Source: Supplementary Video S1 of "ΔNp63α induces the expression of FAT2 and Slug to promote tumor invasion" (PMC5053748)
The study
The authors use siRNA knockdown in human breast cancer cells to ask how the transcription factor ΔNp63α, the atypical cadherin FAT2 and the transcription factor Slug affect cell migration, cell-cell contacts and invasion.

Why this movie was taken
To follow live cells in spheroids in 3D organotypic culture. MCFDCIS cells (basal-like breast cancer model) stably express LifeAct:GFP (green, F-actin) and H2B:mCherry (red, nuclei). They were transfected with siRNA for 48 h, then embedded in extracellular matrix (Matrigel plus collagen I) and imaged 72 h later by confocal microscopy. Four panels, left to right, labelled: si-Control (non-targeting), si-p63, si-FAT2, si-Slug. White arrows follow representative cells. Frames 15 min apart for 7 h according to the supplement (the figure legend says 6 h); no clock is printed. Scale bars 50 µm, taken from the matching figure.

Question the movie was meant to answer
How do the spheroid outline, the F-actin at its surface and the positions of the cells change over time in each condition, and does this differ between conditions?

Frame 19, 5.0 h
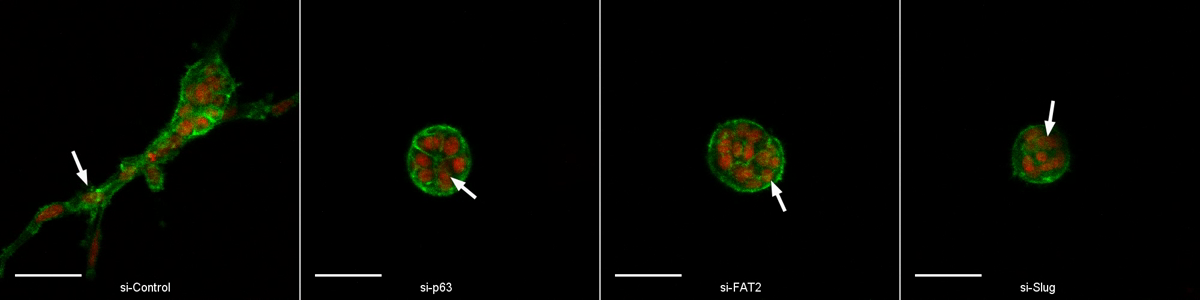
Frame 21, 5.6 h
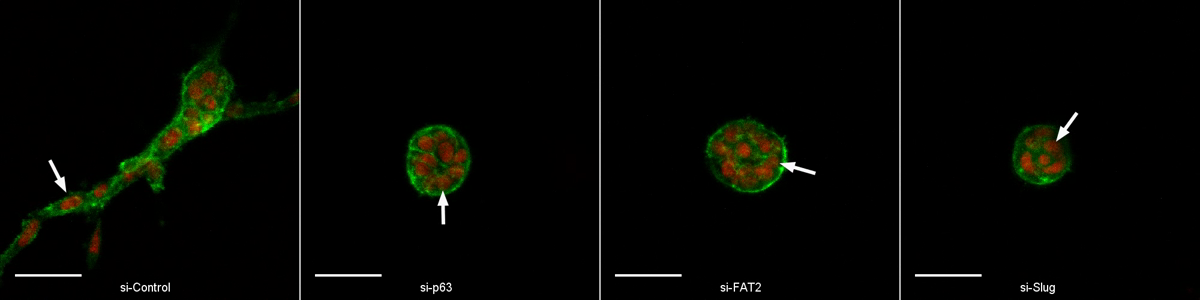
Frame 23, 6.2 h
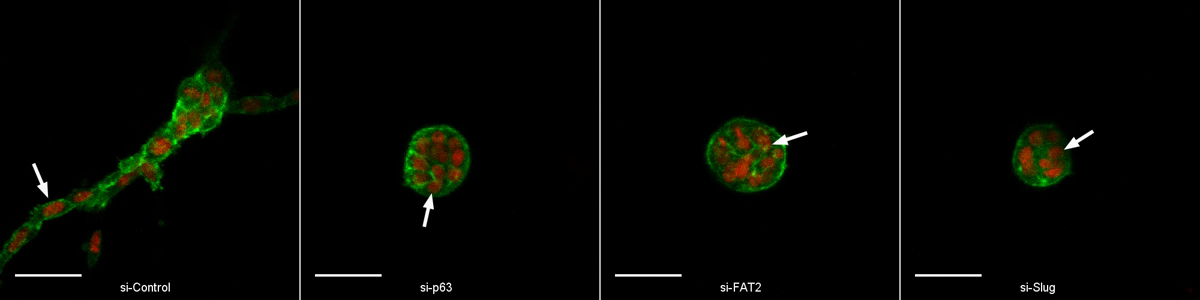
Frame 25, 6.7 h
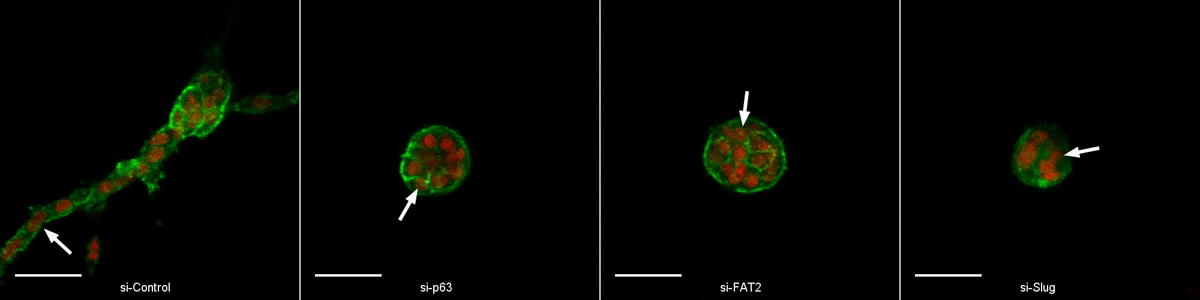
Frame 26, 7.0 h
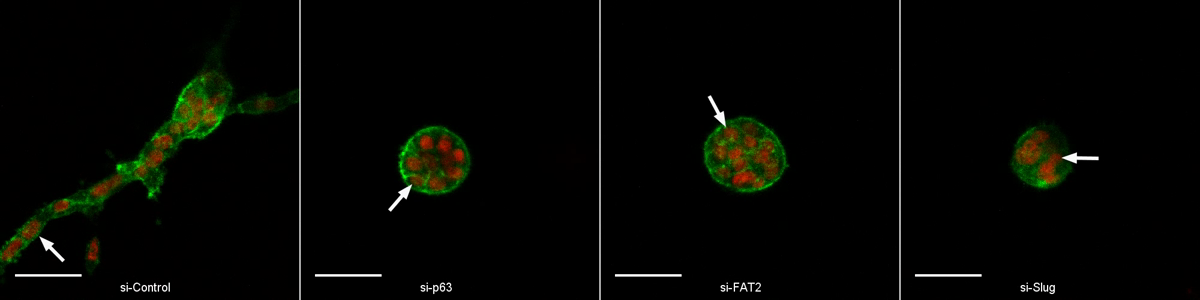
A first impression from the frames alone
The stalled side cell appears to draw its nucleus back into the strand while its actin-rich process stays outside. Seen: this cell scarcely moves for about 5.5 h. Its smooth rounded tip becomes ragged from about 5.6 h. From 6.4 h its nucleus lies closer to the neck, and at 7.0 h a nucleus sits in the neck while the process looks nucleus-free but still LifeAct-rich. Inference: a failed outward excursion is reversed and the cell rejoins the file. The nucleus in the neck earlier read as recruitment from the body may be this one.

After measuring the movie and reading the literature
A side cell's nucleus slips back into strand
In the one invading strand of breast cancer cells filmed, a nucleus in a cell jutting out sideways appeared to move back into the strand within about 45 minutes, while the actin-containing arm it left stayed outside.

This is one event in one cell. No z-stack or membrane label exists, so the decisive test could not be run, and no second movie is available.

In the control spheroid a short spindle cell projects sideways from the neck through which other cells file outward. The first reader proposed that late in the movie its nucleus returns to the strand while its actin-rich process stays outside. The pixels support that. In a zone fixed to a speck in the matrix, red pixels average 42 +/- 13 in frames 12-22, then fall to 27, 6, 0 and 2 in frames 23-26, while green persists. The nucleus's outer pole goes from about 6 to 16 um behind the tip. With 26 unique frames at 15 min, this takes about 45 min at roughly 5.5-6.25 h.

Identity rests mainly on continuity: steps are under 4 um, and the two large upstream nuclei remain upstream. Summed H2B agrees loosely (about 9,000 before, 10,000 after), but it was 14,000 in frame 1 and 13,000 in frame 24, and three other segments in frame 26 have similar totals. The nucleus also rounds and brightens, so tilting probably contributes.

The interpretation must be narrowed. The cell is already outside when filming starts, so no outward excursion was seen; the movie ends before any rejoining. The arm does not retract: its tip ends 17 um from the speck against a baseline of 24 +/- 1.2 um. But that advance is mostly one interval and only regains the position of frames 1-9. So the nucleus moved without the arm withdrawing; a special extension is not shown.

Cause is untested. Three nuclear passages through the neck preceded or accompanied the exit; one was followed by it and two were not, so drag is possible but weakly supported. The other side cell in this strand kept its nucleus outside: 1 of 2 returned.

The paper does not describe the event; its stills stop before it and its track panel is too coarse to decide. The nearest paper opened reports endothelial nuclei making U-turns in sprouts, often near bifurcations. Competition among arms and nucleus-tip coupling in single cells are also known. What is left is a tumour-strand instance, with the actin-positive arm visible after the nucleus has gone: a measured anecdote of a known kind of behaviour. A z-stack with a membrane marker and photoconverted H2B would settle it.

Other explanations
1. Original nucleus left the plane and another took the neck (about 10%). For: z-handling not stated in passages read; 15 min sampling; non-constant H2B total. Against: position continuity and no missing upstream nucleus. Test needed: z-stack; not available.
2. Nucleus tilts end-on instead of moving (about 10% as the whole story; likely contributes). For: area 228 -> 167 px, eccentricity 0.89 -> about 0.5, mean 38 -> 59. Against: centroid shift about 6 um, outer zone emptied.
3. As driver: passive drag by nuclei crowding through the neck (about 35%; untested). For: 1 of 3 passages was followed by exit, with contact in frames 20-24. Against: 2 of 3 passages (frames 5-10; frames 18-19) touched or neared it without pulling it in.
4. Two overlapping cells, arm belonging to a neighbour (about 12%). Needs a membrane label.
5. Bleaching or focus loss (<3%): green in the zone and neighbouring nuclei persist; no saturation in frames 17-26.
6. Mitotic rounding (<5%): no condensed figure by frame 26.

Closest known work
Nearest: PMC6594931 (passages opened). Endothelial nuclei in sprouting branches make U-turns toward the base, 3-6 cells in each of five branches, mostly turning near the tip or bifurcations. Same: nuclear reversal in a multicellular strand near a branch. Differs: endothelium, movement along branches, nuclei without F-actin. Left as new: a tumour strand, and sight of an actin-positive arm remaining after the nucleus leaves (1 cell).
PMC12757058 (passages opened): branched single macrophages/HUVECs choose direction by competition between actin-tipped arms, with seesaw activity in losing arms. Differs: single cells on networks; no nuclear exit in passages read.
PMC9982589 (passages opened): tip actin couples to the nucleus on fibres; IRSp53 loss uncouples nucleus from cell movement. Differs: perturbed single glioma cells.
PMC11348062 (passages opened): leaders replaced by followers in tumour invasion. Differs: turnover at the tip.
PMC5053748: source, opened.

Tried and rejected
Watershed segmentation merged the nucleus with passers in frames 8, 20, 21 and 23, so those totals were not used. The chord-based process boundary wobbles in frames 22 and 25, so a matrix-fixed zone at three thresholds was added. Integrated H2B as a proof of identity was downgraded: neither constant nor unique. The tip 'lengthening' was downgraded: mostly one interval, within the earlier range; tip values at the two highest thresholds fail in frames 6, 7, 13 and 14. Panel drift rejected using the matrix speck. Ten searches found no report of this exact event; weak evidence of absence.

